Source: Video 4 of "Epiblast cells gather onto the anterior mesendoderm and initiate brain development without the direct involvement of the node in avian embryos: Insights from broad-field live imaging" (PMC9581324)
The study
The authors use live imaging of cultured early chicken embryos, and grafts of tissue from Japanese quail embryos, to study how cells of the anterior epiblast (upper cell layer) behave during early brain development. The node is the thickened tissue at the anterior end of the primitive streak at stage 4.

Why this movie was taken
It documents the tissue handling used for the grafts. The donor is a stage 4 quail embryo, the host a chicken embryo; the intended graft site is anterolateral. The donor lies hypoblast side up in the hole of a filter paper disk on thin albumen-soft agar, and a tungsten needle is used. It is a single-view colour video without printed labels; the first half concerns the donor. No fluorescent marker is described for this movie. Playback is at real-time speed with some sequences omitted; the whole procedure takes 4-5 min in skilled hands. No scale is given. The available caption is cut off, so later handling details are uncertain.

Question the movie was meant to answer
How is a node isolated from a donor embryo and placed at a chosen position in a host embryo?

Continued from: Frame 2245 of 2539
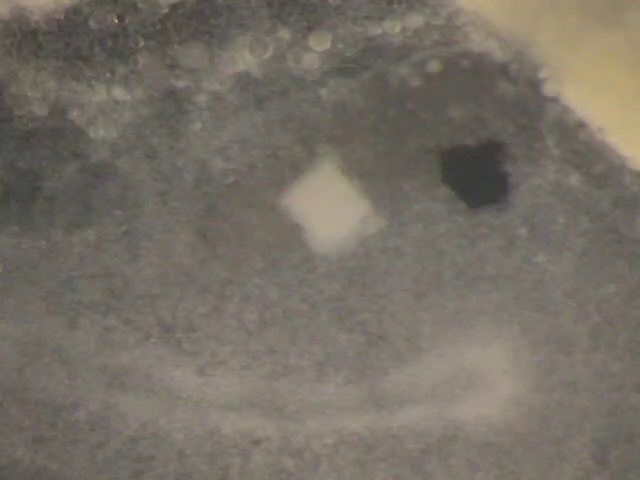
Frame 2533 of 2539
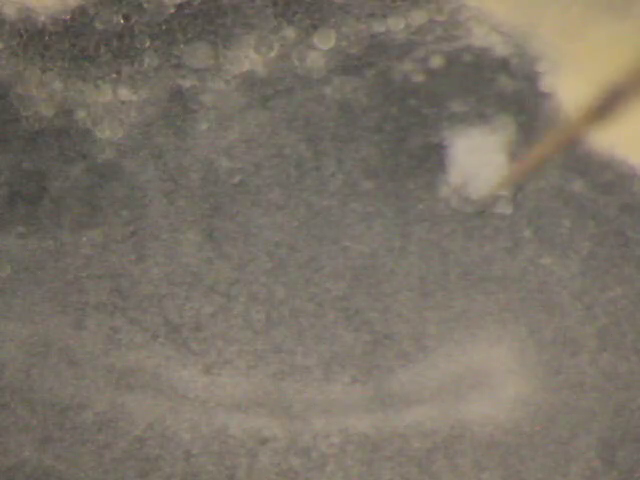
The quail node now occupies the host's anterolateral opening, placing organizer cells against host epiblast well away from the host's own node. The needle slides the block forward and turns it until its sides roughly match the hole. At first it overlaps the medial rim and leaves dark slivers at its lateral and anterior edges; it is then worked laterally, and those gaps disappear. The hole is therefore filled by graft, not closed by host cells.

The slightly oversized graft must then be tucked in. The needle works along its medial edge, where a thinner, greyer strip separates from the bright block and a dark opening shows briefly (around frames 2501-2516) before ruffled tissue covers it. A small pale tag stays at the anteromedial corner; it continues the pointed, thinner corner the block carried as it slid in, so it is probably graft margin, though loosened host deep layer is not excluded. Layer-to-layer alignment along this edge is uncertain, and the needle still touches it.

Close contact should let epithelial edges join and node signals reach host cells, but neither is shown. In other work, healing takes minutes to hours and neural induction several hours. The graft's polarity also remains unreadable, while the host's streak and node stay intact.

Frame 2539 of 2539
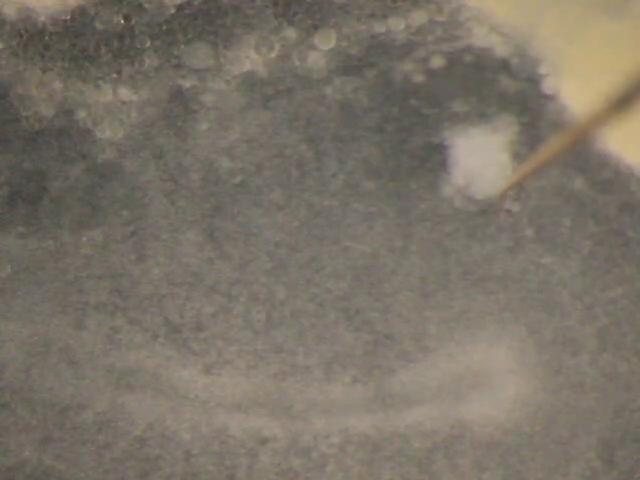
The quail node stays seated in the host opening as the movie ends, with only its anteromedial corner still being adjusted. In this fraction of a second the needle comes to rest at that corner, and the small pale tag there looks smaller and dimmer. The needle may have pressed or tucked this probable graft margin down, but it also partly covers the tag, so that cannot be confirmed.

The block keeps its shape with no dark gap around it, so contact with host tissue is probably close on most sides, but its medial edge remains ruffled and layer alignment there uncertain. Because the needle still touches the graft, its ability to stay in place unaided is untested.

The movie therefore shows isolation and placement of a coherent node beside an intact host axis. Healing, cell survival, polarity and any inductive response would need later observation.

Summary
The stage 4 node is an organizer: its cells contribute to the axial midline and, in other work, signal neighbouring epiblast to become neural. This movie shows a living sheet being cut and refitted, not that signalling. Times are frame numbers, because sequences are omitted.

By frame 763 the quail node is outlined by four slits, barely changed in shape. After an omitted step it flips back repeatedly through its full depth, hinged on the streak (766–1081); by 1309 it is a free, square explant beside a sharp-edged hole. It then rolls and drifts in fluid (1321–1361), is gathered between the forceps tips by 1633, and is followed as they lift out of the fluid (1641–1691).

At 1789 a similar block lies in a second embryo, almost certainly the chick host. A host patch is loosened between 1789 and 2239 and gone by 2245. The graft fills that opening by 2533. Cell cohesion keeps the node in one piece; no healing, cell migration or induction is visible. In a companion movie of the same paper, a labelled node grafted beside the host node elongates over about eight hours.

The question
The movie answers it clearly for the main steps, partly for the details. A node is isolated by repeated strokes in front, behind and along both flanks (1–763), freeing its full depth (766–1309) and carrying it in a fluid film between forceps tips (1321–1699). It is placed by cutting an anterolateral opening slightly smaller than the graft (1789–2245), sliding and turning the block into it, and tucking in its medial edge (2245–2539), far from the host's intact node.

The cut that first opened the anterior gap, release from the forceps, final removal of the host patch and arrival in the host are not shown, so the block's identity is inferred. Which face is up, which edge was anterior, how well layers align and whether the graft stays in place unaided remain unknown.

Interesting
1. The donor's slits stay narrow until the block is displaced (to 763), and its hole is square before and after the forceps' fluid distorts the view (1309, 1783). The sheet may carry little tension here, or attachments may limit recoil. I am fairly sure of the observation, unsure of the cause. Laser cuts with recoil measurements, with and without vitelline membrane attachment, would separate these.

2. The node blends with its surroundings when outlined (763), yet as a graft it outshines the host's own node, even once seated (2539). It is still dimmer than the donor streak when lying flat during the flipping (841–931) and nearly matches it once tilted and almost free (1101). Tilt, inversion, tucked edges or exposure could explain this, as could compaction or thickening after release. I am moderately sure of the brightness, unsure of compaction. Optical sections before and after excision, with and without myosin inhibition, would test this.

3. The front of the host streak bends toward the operated side, already at 1789 before the hole opens, and still at 2539. This may be natural asymmetry or strain from mounting or cutting. The bend is fairly clear, its cause unknown. Uncut and opposite-side controls, filmed from before cutting, would tell.

